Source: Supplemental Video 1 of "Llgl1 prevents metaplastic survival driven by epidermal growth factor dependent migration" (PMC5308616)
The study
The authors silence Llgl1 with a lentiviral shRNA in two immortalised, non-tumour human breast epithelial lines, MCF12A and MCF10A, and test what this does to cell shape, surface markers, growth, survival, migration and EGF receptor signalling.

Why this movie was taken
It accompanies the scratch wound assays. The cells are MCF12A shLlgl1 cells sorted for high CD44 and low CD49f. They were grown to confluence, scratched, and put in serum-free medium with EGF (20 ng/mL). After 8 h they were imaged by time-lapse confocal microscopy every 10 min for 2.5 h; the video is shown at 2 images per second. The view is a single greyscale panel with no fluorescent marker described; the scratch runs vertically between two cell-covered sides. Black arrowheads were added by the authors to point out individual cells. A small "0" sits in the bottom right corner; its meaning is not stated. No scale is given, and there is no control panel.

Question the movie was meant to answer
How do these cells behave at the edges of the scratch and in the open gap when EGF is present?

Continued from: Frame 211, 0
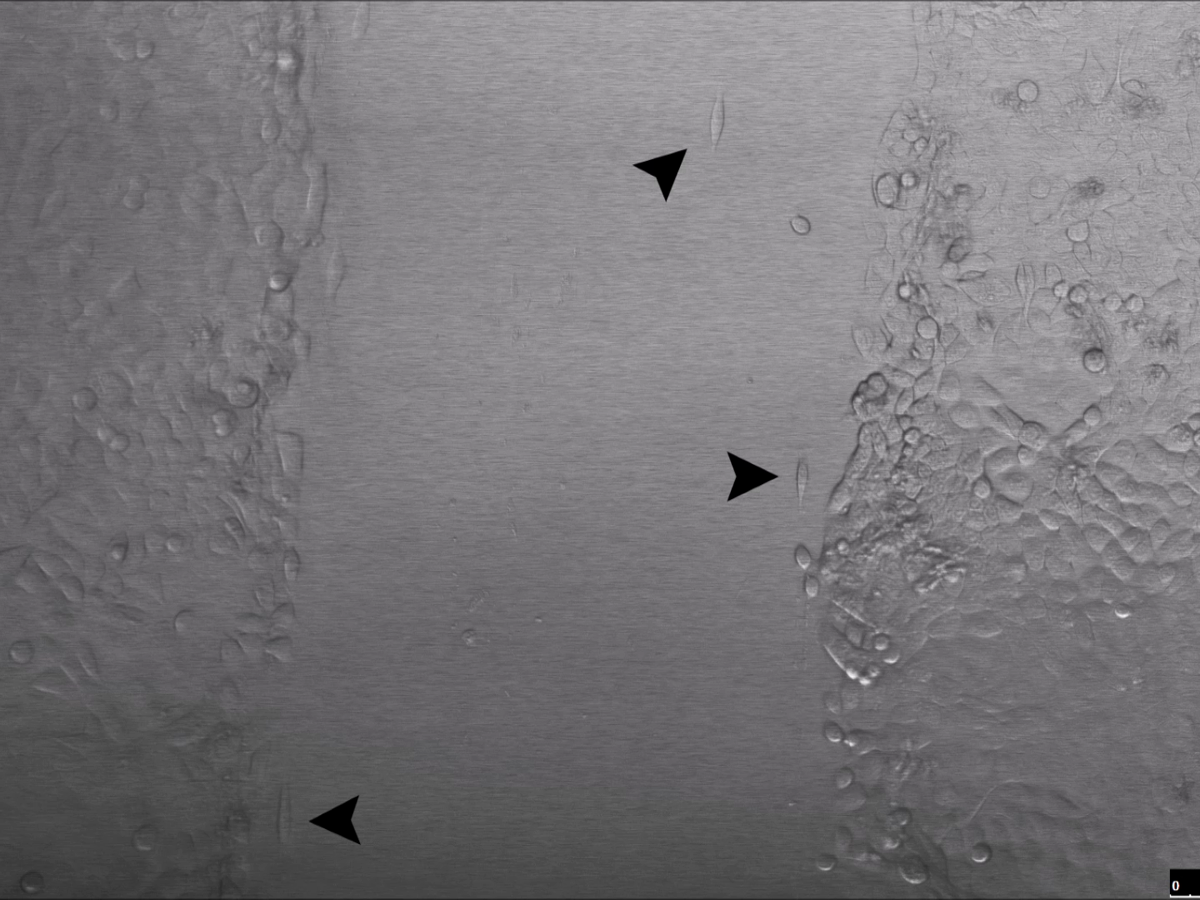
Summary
EGF-treated, Llgl1-depleted MCF12A cells kept an epithelial sheet while some edge cells moved separately. The movie holds 15 distinct images; at the stated 10 min spacing they cover 140 min, from about 8 h after scratching. At the start, the gap was wide and the sheet largely cobblestoned. The upper arrowhead's cell crawled three to four times its initial length into the gap, about a quarter of its width, probably by repeated Rac-driven protrusion, adhesion and rear retraction. It slowed after 80 min, then elongated along the scratch. The middle and lower cells mostly slid along their margins, in opposite directions. An unmarked isolated cell changed from spindle to sphere, lemon, spindle and oval, first drawing back toward its margin and finishing no further into the gap. Meanwhile about twenty rounded cells became touching pairs, many of which re-spread, which fits division; the middle cell's round partner did so between 110 and 120 min. At least one round cell instead broke into fragments, probably dying. The gap stayed open.

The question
The movie answers this partly. With EGF present, some edge cells move alone, with changing shapes and inconsistent direction. Only the upper arrowhead's cell clearly migrates into the gap. Cohesion is not wholly lost: cobblestone packing persists, and the less sharply focused sheet drifted slowly along the scratch as a group, in the lower cell's direction, its edge gaining about one cell width locally while the other edge hardly advanced. How the separate cells first left the sheet is unseen, because filming began after scratching. Without Llgl1-expressing or EGF-free controls, neither Llgl1 loss nor EGF can be named as the cause, and a few marked cells cannot give a frequency.

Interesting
1. Cells beside both margins elongate and slide parallel to the scratch, but in opposite directions. Scored substrate or matrix, contact with neighbours or, for the lower cell, drift of the sheet beside it may guide them more strongly than free space does. I am confident of the movement, unsure of the cause. Barrier-made gaps on uniform matrix, which avoid scoring, would test this.

2. The unmarked isolated cell rounded twice without visibly dividing, and its first rounding carried it backwards. Weak adhesion and cortical contraction could be competing with spreading, perhaps as switching between migration modes. Confidence in the shape changes is high, in the mechanism low. Paxillin and F-actin live imaging, with ROCK inhibition or different matrix densities, would help.

3. Many cells round and divide in serum-free EGF medium, including one just outside the sheet. Division could transiently loosen edge contacts and release cells, or merely coincide with migration. Division is well supported, the link to release speculative. Tracking with histone and E-cadherin reporters, with and without EGF, cell-cycle arrest and Llgl1 re-expression, would separate these.

